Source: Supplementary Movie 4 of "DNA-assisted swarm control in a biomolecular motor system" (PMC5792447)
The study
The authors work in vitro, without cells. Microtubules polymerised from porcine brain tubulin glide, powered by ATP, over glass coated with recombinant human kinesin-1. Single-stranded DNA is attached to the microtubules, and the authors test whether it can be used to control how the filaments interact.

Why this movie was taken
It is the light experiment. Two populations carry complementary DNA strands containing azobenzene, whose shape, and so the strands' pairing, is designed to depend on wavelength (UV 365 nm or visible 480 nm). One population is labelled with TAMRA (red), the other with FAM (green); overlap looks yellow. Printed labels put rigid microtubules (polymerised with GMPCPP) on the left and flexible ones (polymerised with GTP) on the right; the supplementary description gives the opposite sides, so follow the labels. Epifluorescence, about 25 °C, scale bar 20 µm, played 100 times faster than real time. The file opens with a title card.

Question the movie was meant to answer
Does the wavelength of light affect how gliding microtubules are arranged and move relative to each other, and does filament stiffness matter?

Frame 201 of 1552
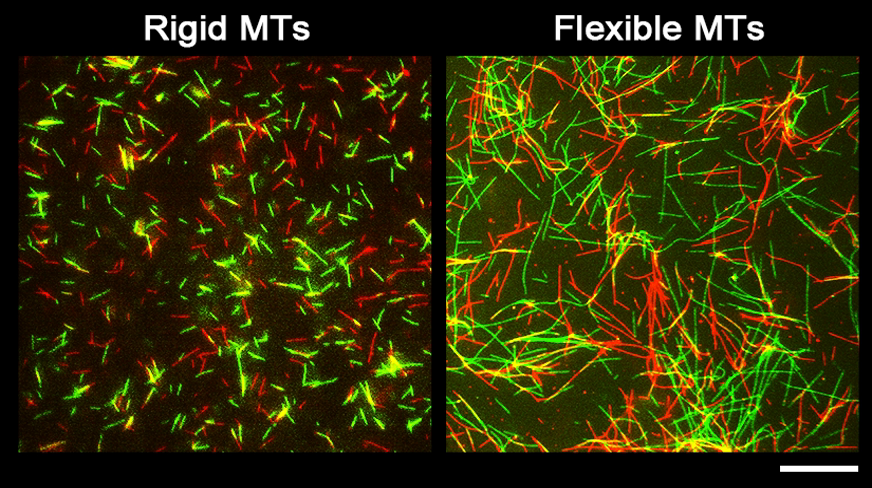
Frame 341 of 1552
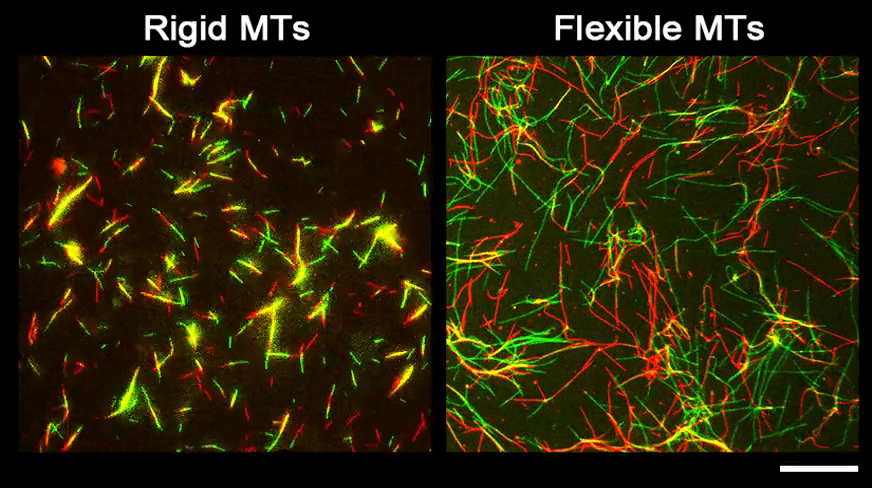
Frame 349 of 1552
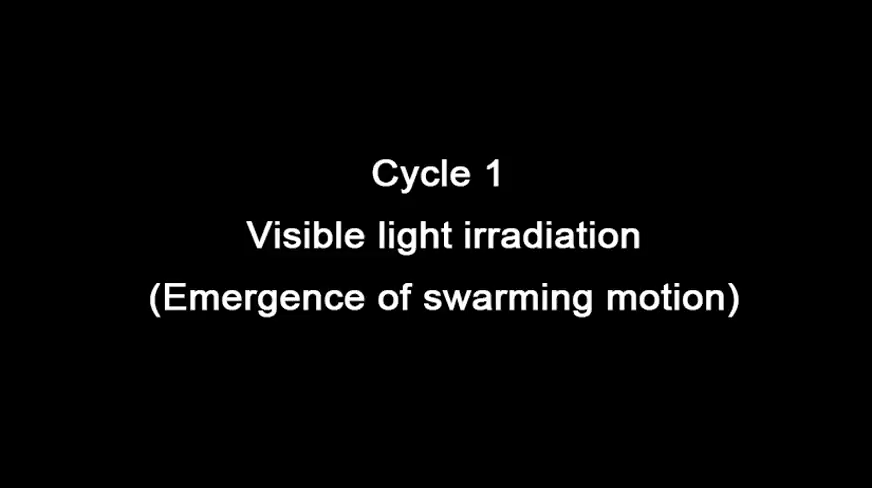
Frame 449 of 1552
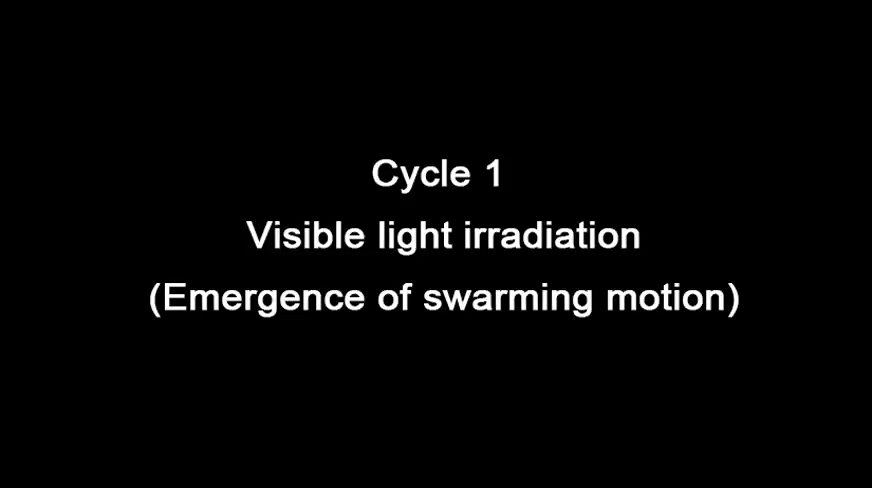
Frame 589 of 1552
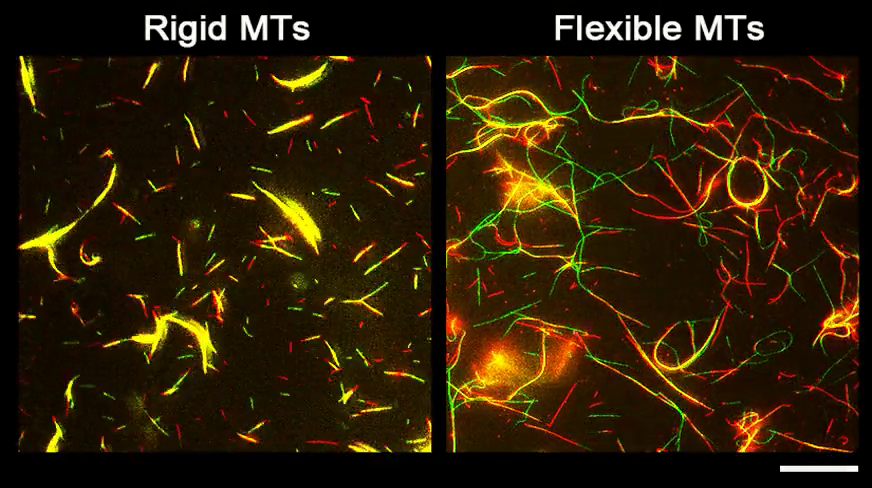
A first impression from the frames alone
Mixed bundles regrow in every segment labelled UV. Seen: after each UV card, scattered rigid filaments re-associate into mixed TAMRA-FAM groups while gliding. In 201-341 separate objects fall by about 40% and the mixed share of labelled area rises from about a quarter to a half. In 1156-1297 the fall is about a fifth. Known: cis-azobenzene should weaken the duplexes, and blue-range light can return cis to trans. Inference: FAM excitation may be erasing the UV state. The FAM background fades during the same segments, which fits a substantial blue-light dose. Alternatively, part of the attraction does not depend on light (residual trans strands, crowding, collisional alignment). If imaging resets the switch, the off state is limited by the readout.

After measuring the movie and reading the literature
"Off" microtubule swarms regrow while being imaged
In the movie's three clips labelled ultraviolet (the "off" state), DNA-coated gliding microtubules pair up again with partners of the other colour, possibly because the blue light used to see the green filaments falls in the band that switches the DNA back on, though the movie cannot test that cause.

What cannot be tested comes first. The files hold no recording without FAM light, no exposure series, no non-complementary photoswitch strands and no note of whether UV stayed on. The cause below is inference; the regrowth is seen.

Microtubules carrying complementary azobenzene DNA should ignore each other after UV, because the bent (cis) form weakens the duplex, and bundle under 480 nm light. The movie's UV clips stand for the off state, yet they are not static. In 3 of 3 rigid clips, one field each, scattered filaments re-associate into two-colour groups as they glide. Overlap rises from 0.31 to 0.48, 0.505 to 0.585 and 0.30 to 0.42. With labelled area held constant, so that fading cannot contribute, it still rises in 3 of 3 fields and in 12 of 12 quadrants, two of them marginally. Relative to chance, the gain is then modest, especially in UV2. The flexible filaments show it in 3 of 3 clips, 11 of 12 quadrants.

Without linker DNA there is no rise in 2 of 2 other movies, though those fields are sparser. Dissociation DNA is an imperfect control: overlap falls in Movie 1, less so at constant area, and does not fall in Movie 2. So I do not lean on it.

Why does pairing return? The Methods suggest an answer. The on-switch is 480 nm, and FAM is viewed through a 460-500 nm filter recorded at 100% transmittance; UV came through a separate block. Each green picture is probably also a dose of on-light. Each visible clip opens above the level where its UV clip ended. I give this about 60%.

The main rival is pairing never fully switched off. Aligned mixed pairs are far above chance at the first UV images; the paper's own UV points are above zero in cycles 2 and 3; and its cis melting curve is still rising at 25 C. Against a simple continuing rise, the second visible clip is flat and the third falls. The first reader's argument from FAM fading is weak, because a visible clip fades too and the third UV clip hardly does.

The paper plots one UV point per cycle and, in what I read, does not mention regrowth, but it prints both wavelengths. PMC11304547 already treats GFP/YFP imaging as a problem for azobenzene switches. What is left is a readout caveat for this swarm system: real in these clips, of known kind, cause untested.

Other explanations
1. Residual attraction after UV with no imaging reset (unconverted trans strands, or weak multivalent cis pairing), so collisions rebuild bundles. About 28% as main cause, likely a contributor. For: aligned pairs 20-112 times chance at the first UV images; UV points of about 15% and 21% in cycles 2 and 3 of Fig. 5d, read by eye; the cis melting curve is broad and has not reached its plateau at 25 C (Supplementary Fig. 5). Against: dispersal had to win before the clip and then stop.
2. Colour-blind attraction or collisional alignment with 0.2% methylcellulose. About 7%. Against: no rise without linker in 2 of 2 movies and pure-red objects do not grow. Both are weak: sparser fields, no non-complementary photoswitch control.
3. Thermal cis-to-trans relaxation. About 3%; hours to days for parent azobenzene (established knowledge).
4. Fading, threshold or display artefact. About 2%; the rise survives constant-area masks in 3 of 3 and is visible by eye.
An ordinary form of the best reading is that the 'UV' card simply precedes the opening of the visible period.

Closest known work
Nearest: PMC11304547 (opened, keyword passages): azobenzene tubulin inhibitors; GFP/YFP excitation compatibility is treated as a design problem, and an attached rhodamine drives Z-to-E switching at 540-590 nm. Same principle; differs in being a small-molecule drug, not DNA pairing between gliding filaments. What is left as new is only the observed regrowth in this swarm system's off-state clips.
PMC5792447 (opened): same data; reports the switch, not the regrowth.
PMC7476543 (opened, keyword passages): group review, UV off / 480 nm on, no such caveat in those passages.
PMC6079095 (opened, keyword passages): same group and GFP-B settings, linker-DNA swarming, no photoswitch experiment.
PMC3622882: opened, no matching passage.

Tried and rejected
FAM fading as a dosimeter: also in VIS1, almost absent in UV3, red fades too. Aligned-pair count as a growth measure: falls in UV2. Object counts in the flexible field: one connected network. Dissociation DNA as positive control for falling overlap: only partial in Movie 1 and wrong-signed in Movie 2 at constant area. Movie 1 linker clip as positive control for rising overlap: already swarmed, nearly flat (0.316 to 0.357, rho 0.11); rigid VIS1 is the visible swarming case that the measure does detect (rho 0.90). Following single encounters was not attempted. A check returned no output and was rerun as a check.

